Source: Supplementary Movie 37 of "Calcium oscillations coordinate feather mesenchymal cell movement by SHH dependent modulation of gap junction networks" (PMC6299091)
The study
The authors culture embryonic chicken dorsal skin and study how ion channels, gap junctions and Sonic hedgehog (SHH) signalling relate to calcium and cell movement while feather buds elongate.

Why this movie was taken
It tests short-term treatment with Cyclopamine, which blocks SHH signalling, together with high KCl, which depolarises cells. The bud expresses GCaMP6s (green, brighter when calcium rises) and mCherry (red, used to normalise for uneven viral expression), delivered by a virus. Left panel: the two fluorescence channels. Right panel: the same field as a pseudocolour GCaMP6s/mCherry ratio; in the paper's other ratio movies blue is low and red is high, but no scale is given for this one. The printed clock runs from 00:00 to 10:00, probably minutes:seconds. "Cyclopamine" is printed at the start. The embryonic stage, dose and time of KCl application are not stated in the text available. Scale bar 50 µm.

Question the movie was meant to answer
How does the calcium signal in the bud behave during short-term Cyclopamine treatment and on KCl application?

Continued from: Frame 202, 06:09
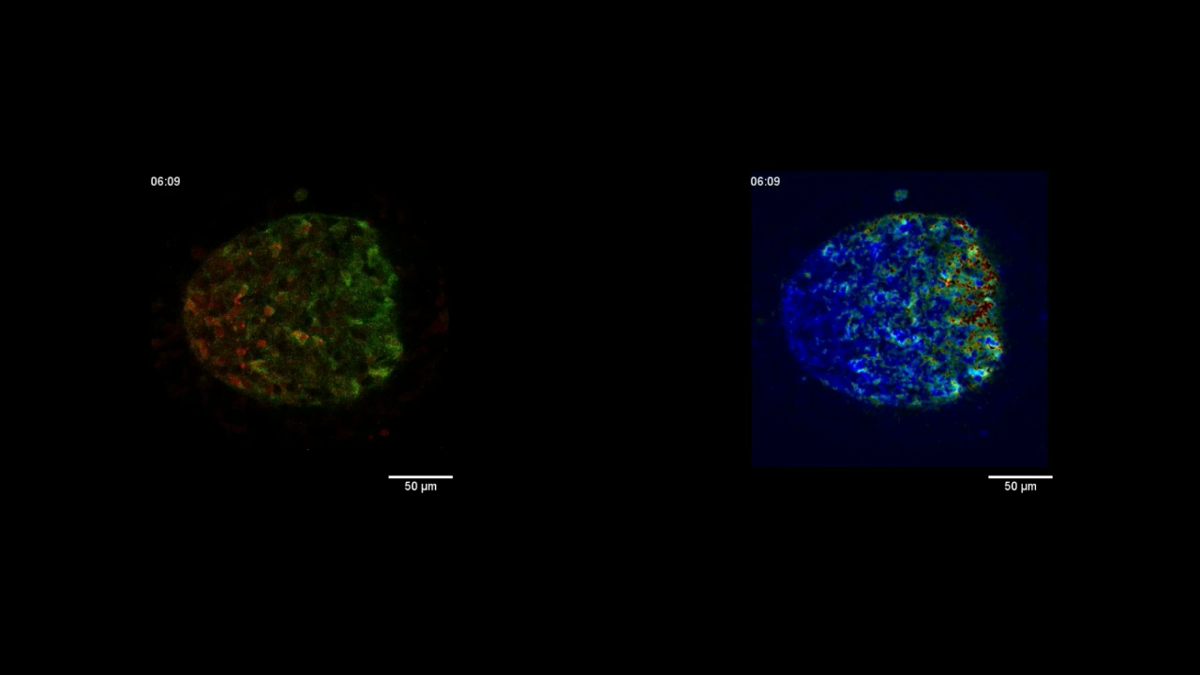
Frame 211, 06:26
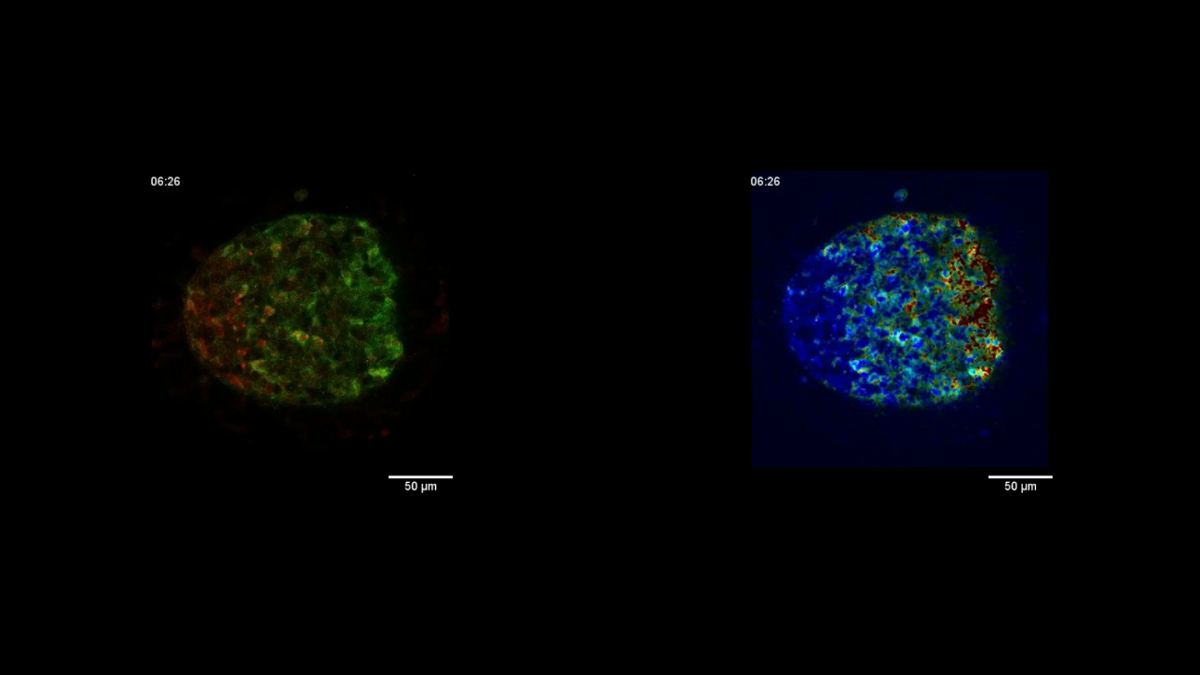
The bud mesenchyme is still gaining calcium more than three minutes after the KCl label appeared and about twenty seconds after it vanished. Along the weakly mCherry-expressing edge, the highest-ratio points fuse into nearly continuous patches by 06:18–06:26, with GCaMP6s about sixfold up. These are probably at the top of the ratio scale, so further rises there may be hidden. The middle of the bud fills in too, with isolated high points by 06:26 and GCaMP6s about fourfold up. Such a climb fits depolarisation that has not yet been washed out, with continuing calcium entry, perhaps helped by store release.

Many central cells now show as raised rings around low cores of roughly nuclear size. GCaMP6s is weaker in the cores than in the rings while mCherry is about equal, so the cores are probably nuclei that exclude GCaMP6s, and some gaps I earlier read as poorly responding cells may be nuclei instead.

The rounded far end stays low in ratio. Its GCaMP6s tops out at about twice its starting level near 06:18, while the rest still rises, so its smaller response also stops growing first. No front advances into it. The cell beyond the edge fades slightly as the bud rises.

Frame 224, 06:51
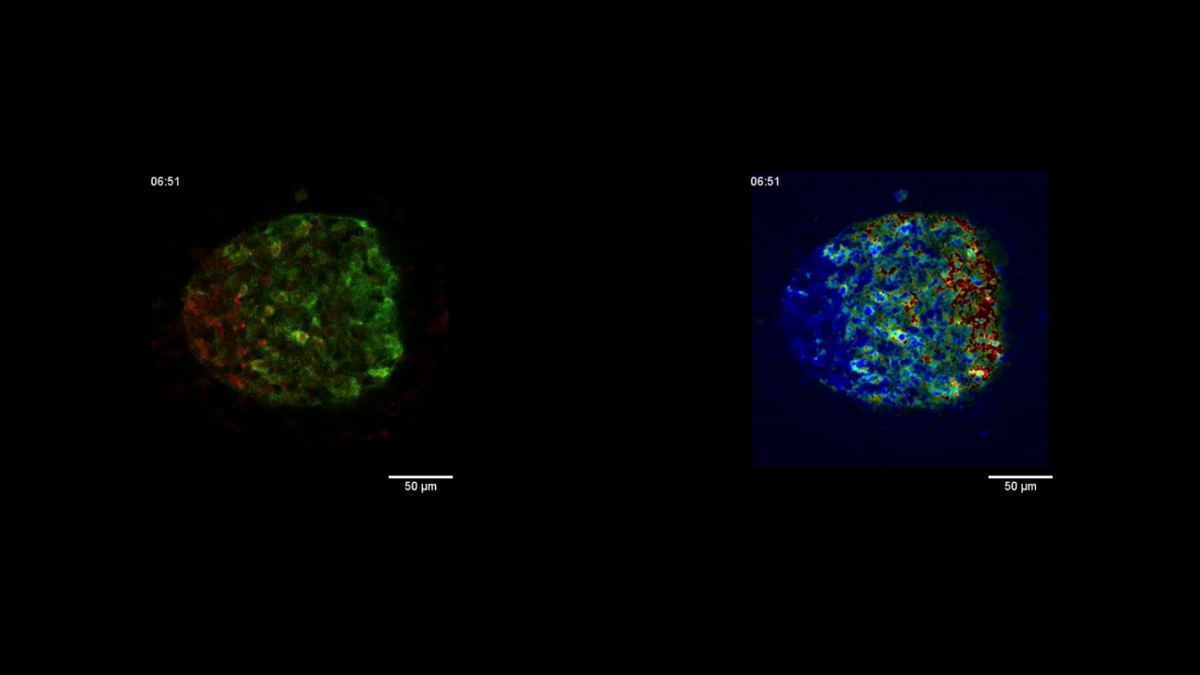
The bud's calcium response is still rising, but more slowly, and is nearing a plateau. The weakly mCherry-expressing edge changes little in ratio because its highest values are probably at the top of the scale; its GCaMP6s still climbs from about six to seven times its level before KCl. The middle of the bud and the flanks gain too: a central cell and one near the lower edge climb steadily from about 06:37 to 06:51, and a patch on the upper flank fills out.

A slowing rise fits calcium entry increasingly balanced by pumping and channel inactivation, and also KCl beginning to leave the tissue now that its label has gone; the sensor may be approaching saturation as well. Several rings keep their low cores in the same place throughout, which strengthens the reading of these cores as nuclei.

The rounded far end is already recovering: its GCaMP6s falls from nearly double to about 1.7 times its starting level while its neighbours still rise. Calcium is therefore not spreading into it from the raised tissue beside it, and its cells reach their own balance earlier.

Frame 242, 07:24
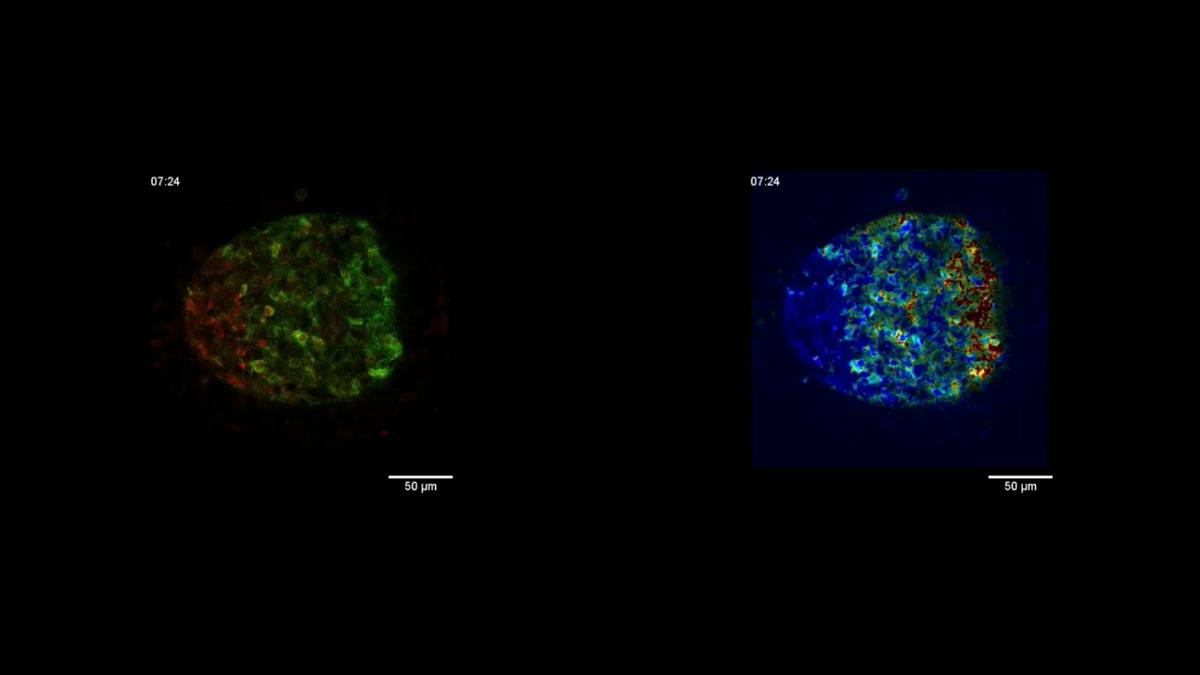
The bud's calcium response to KCl has peaked and is starting to ease. GCaMP6s is highest at about 06:45–06:55 in most of the bud and then falls, so that by 07:24 it has lost roughly a tenth of its rise in the middle and slightly more at the weakly mCherry-expressing edge. The ratio shows this a little later: the edge holds its highest values until about 07:08, then from 07:13 its saturated patches become more broken and the high points through the middle thin out. The central cell that had been climbing keeps its raised ring but loses some intensity.

The decline is slow, and most of the tissue remains far above its level before KCl. It begins nearly a minute after the KCl label vanished. In an untreated bud from the same study, GCaMP6s also begins to fall within about a minute of the label going, so repolarisation during washout is a likely cause, together with channel inactivation and calcium export.

The rounded far end continues to fall, ahead of the rest, and has lost about half of its small rise. The cell beyond the edge continues to fade.

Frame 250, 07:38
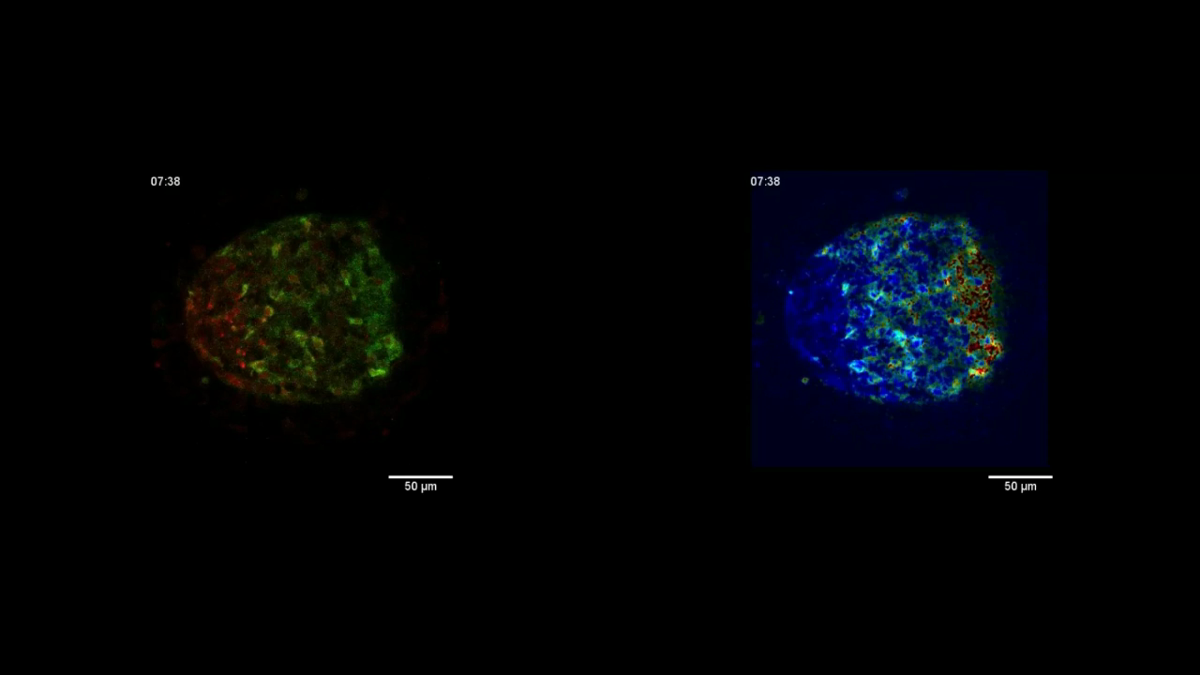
The bud mesenchyme is now losing calcium more clearly, across the whole tissue. The ratio suggests that the middle falls first: its high-ratio patches shrink by 07:30 and are mostly gone by 07:38, while the weakly mCherry-expressing edge keeps its highest values. GCaMP6s shows instead that both fall together, each to about 70% of its peak rise, so a saturated ratio is hiding the loss at the edge.

The bright central cell drops to a moderate level, but its mCherry dims as well at 07:38, so a small focus shift accounts for part of that step. The ring-shaped cells stay in place, and the steady dimming of GCaMP6s since before the shift shows the wider decline is real. Several cells bordering the strongly mCherry-expressing half stay raised, so recovery is uneven between cells. No front of recovery crosses the bud. Repolarisation as KCl washes out would fit this, with channel inactivation and calcium export contributing.

The rounded far end, which turned first, is now down to about a third above its starting level. Outside the bud, a small round cell becomes more evident from 07:30, again out of step.

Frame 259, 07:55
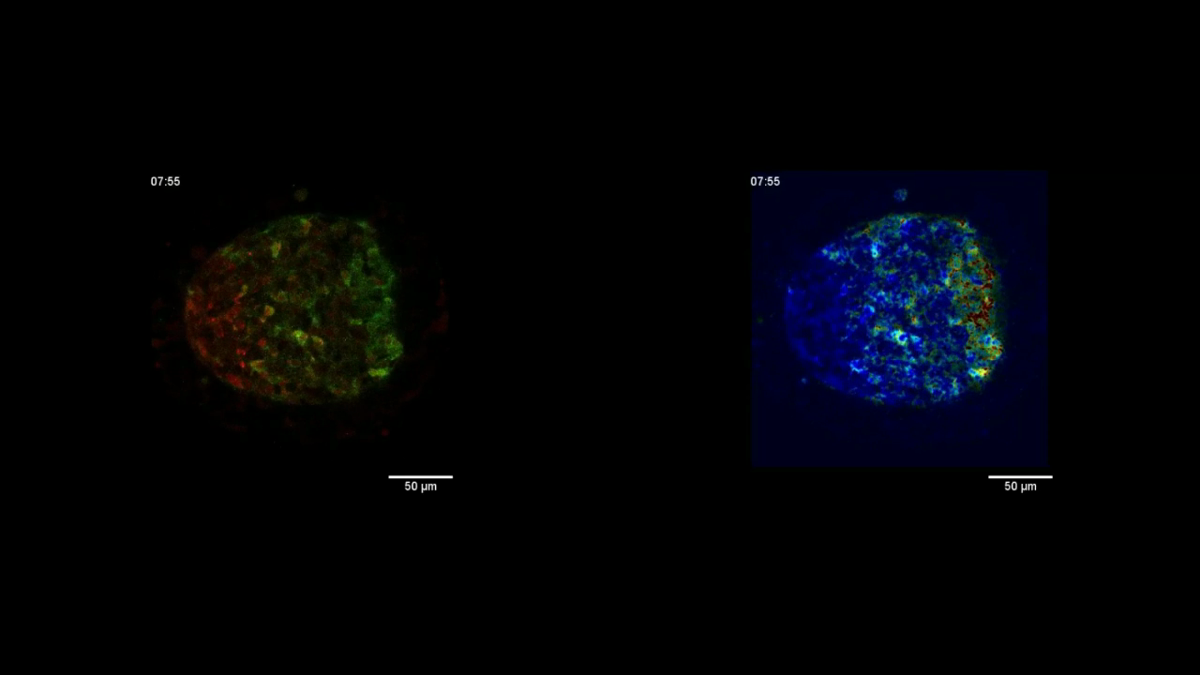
The bud mesenchyme keeps losing calcium, and the decline at the weakly mCherry-expressing edge is now visible in the ratio too. Its highest-ratio patches break up from about 07:44 and by 07:55 survive only as small islands, while GCaMP6s there continues the fall it had already begun, from about 5.2 to 4.6 times its level before KCl. This supports the idea that a saturated ratio hid the start of the fall at this edge. Cells bordering the strongly mCherry-expressing half, still raised at 07:38, also fade gradually, most of them by 07:52–07:55.

Recovery remains cell-specific: a central ring-shaped cell and its neighbour hold a raised ratio throughout. A cell near the upper flank looks like a sharper ring by 07:55, but its GCaMP6s is slowly falling, so this is better focus rather than a new rise. Differences between cells fit variable calcium export or channel inactivation. mCherry recovers in several cells between 07:38 and 07:55 as focus shifts back, which exaggerates or blurs changes in single cells but not the steady decline of the tissue.

Outside the bud, one small round cell stays raised through 07:44 while another remains faint, still out of step.

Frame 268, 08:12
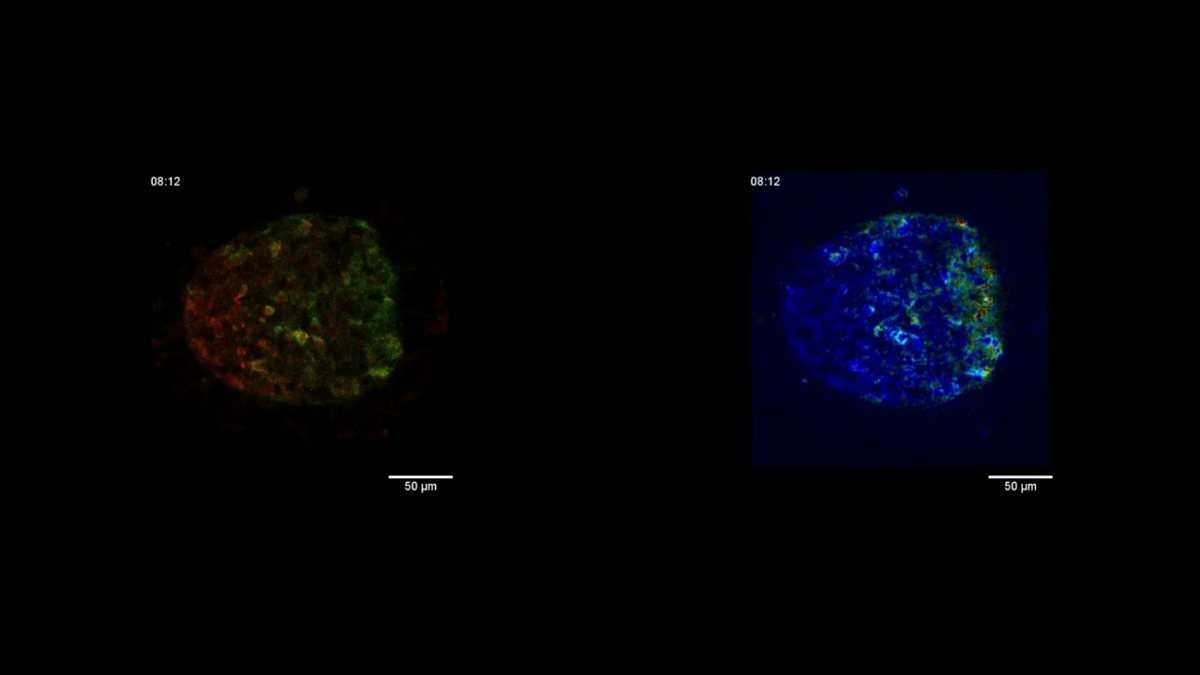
The bud mesenchyme keeps clearing calcium, with the decline slow and broad. Along the weakly mCherry-expressing edge, the highest-ratio islands shrink from about 08:00. One cluster midway along the edge holds until 08:09 before thinning by 08:12, and GCaMP6s dims in the same tissue. Both the edge and the middle have now lost more than half of their peak rise. The mesh through the middle becomes sparser as well, and a patch bordering the strongly mCherry-expressing half is mostly lost.

The cell near the upper flank that looked like a bright ring at 07:55 loses its ratio signal quickly, but its GCaMP6s falls smoothly, so this is ordinary recovery crossing the visible threshold. The central ring-shaped cell and its neighbour hold their ratio longer, perhaps because they export calcium more slowly or their channels inactivate less.

The edge remains nearly fourfold above its GCaMP6s level before KCl, so recovery is incomplete. Scattered loss without a retreating front fits each cell restoring its own balance as KCl washes out.

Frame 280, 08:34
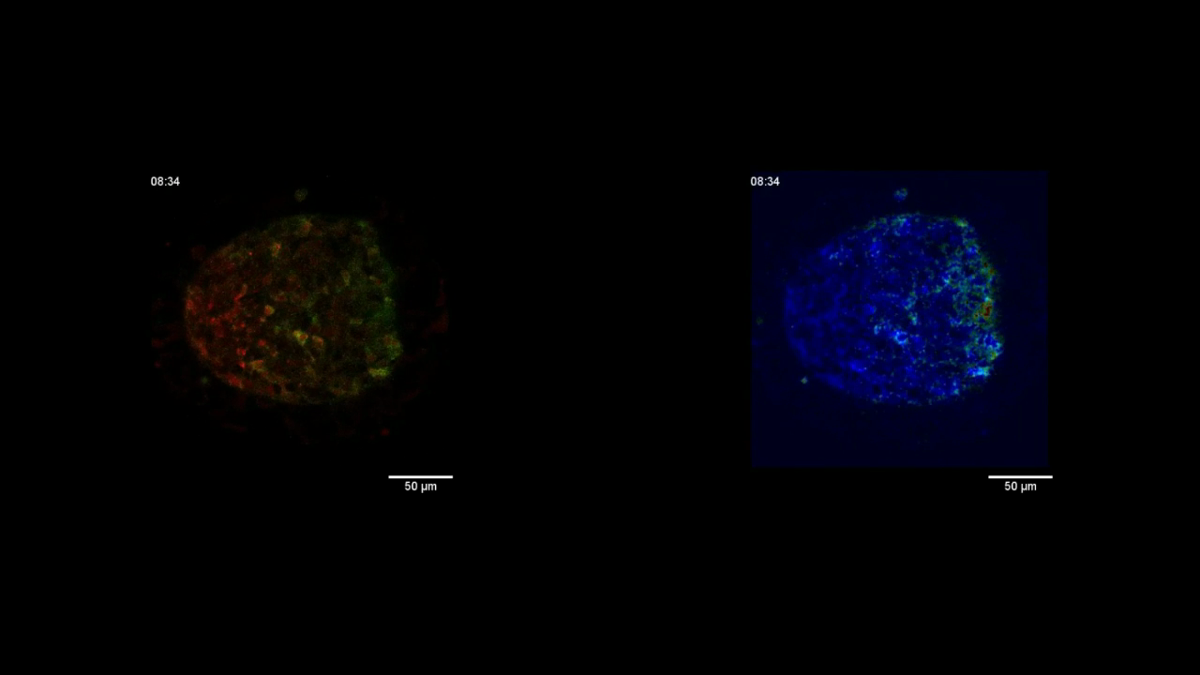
The bud mesenchyme continues to clear calcium, and cells that had kept a raised ratio are now fading too. The central ring-shaped cell, still strongly raised at 08:14, is only a faint ring by 08:34, and its neighbour has nearly faded. The ratio seems to drop in steps, but GCaMP6s in the central cell falls smoothly and passes half of its peak rise at about 08:22, some twenty seconds after the tissue around it. It is therefore a somewhat slower cell rather than a resistant one, which fits slower calcium export or channel inactivation.

Around it the mesh breaks into scattered points. Along the weakly mCherry-expressing edge, the highest-ratio islands thin until only one small site midway along it stands out at 08:34, fluctuating too much to count as a new rise. GCaMP6s dims along the edge while mCherry remains visible, so general dimming is an unlikely cause. The edge still sits nearly threefold above its GCaMP6s level before KCl.

Outside the bud, a small round cell beyond the lower flank rises from about 08:20 as the bud falls, again independently.

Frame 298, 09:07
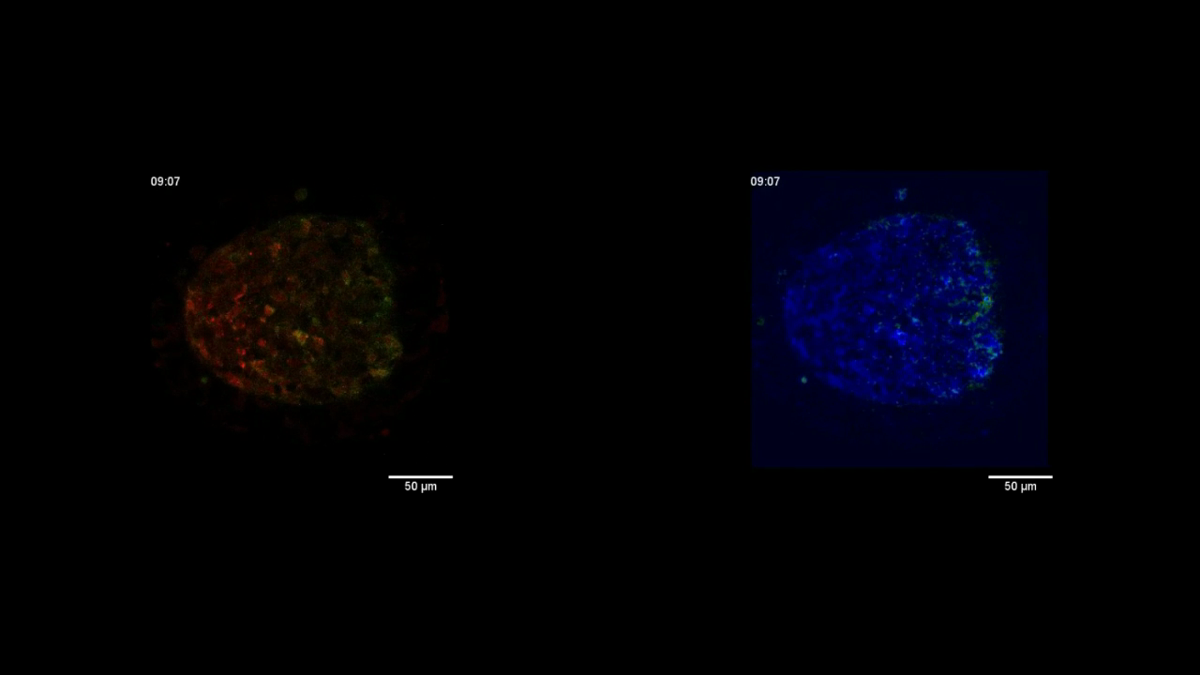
The bud mesenchyme is well advanced in its calcium recovery but not finished. Along the weakly mCherry-expressing edge, the last highest-ratio site is gone by 08:45, and the surrounding mesh thins until only sparse strands and points remain at 09:07. In the ratio this edge now looks much like its flickering state before KCl, yet its GCaMP6s is still about twice that level, and the middle is about 60% above it, so the ratio display makes recovery look more complete than it is. The rounded far end is already close to its starting level.

The central cell's ring appears to break up and flicker at 08:56, but its GCaMP6s falls steadily throughout and remains more than double its level before KCl at 09:07. The flicker is therefore the ratio hovering near the visible threshold rather than renewed signalling.

The fall has taken about two minutes, much like the rise, so this is a slow, reversible response. No second rise or wave appears. Since the KCl label vanished three minutes ago, repolarisation during washout is the simplest driver, with calcium export outpacing entry; channel inactivation may have helped. Outside the bud, the small round cell beyond the lower flank stays raised.

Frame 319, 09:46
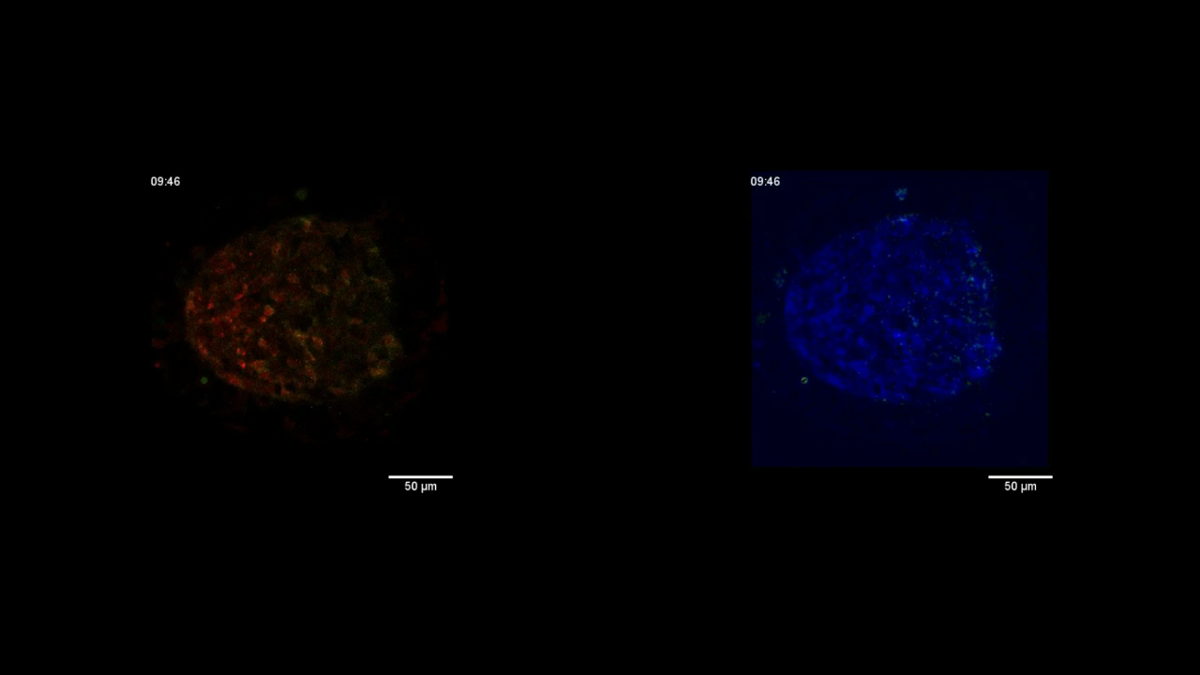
The bud mesenchyme has come most of the way back to low calcium. The remaining mesh along the weakly mCherry-expressing edge breaks up gradually, with clusters holding until about 09:27, and by 09:46 only scattered points flicker there. GCaMP6s fades further, to about 1.3–1.4 times its level before KCl at the edge and in the middle, and to baseline at the rounded far end, which fits continued calcium export with little entry. mCherry also drifts down slightly, so bleaching may contribute a little to the last part of the fall.

The central cell is still recovering: its ring looks clear at 09:13–09:21, shrinks to a small bright spot at 09:32 and is almost gone from the ratio by 09:46, while its GCaMP6s simply keeps declining and is still well above its level before KCl. It is probably among the last cells to restore its balance.

No coordinated activity or wave follows recovery, so the large KCl response did not leave the bud signalling on its own. Short cyclopamine treatment therefore still permits a slow, reversible response. Outside the bud, the small round cell beyond the lower flank stays raised, so calcium is not falling everywhere.

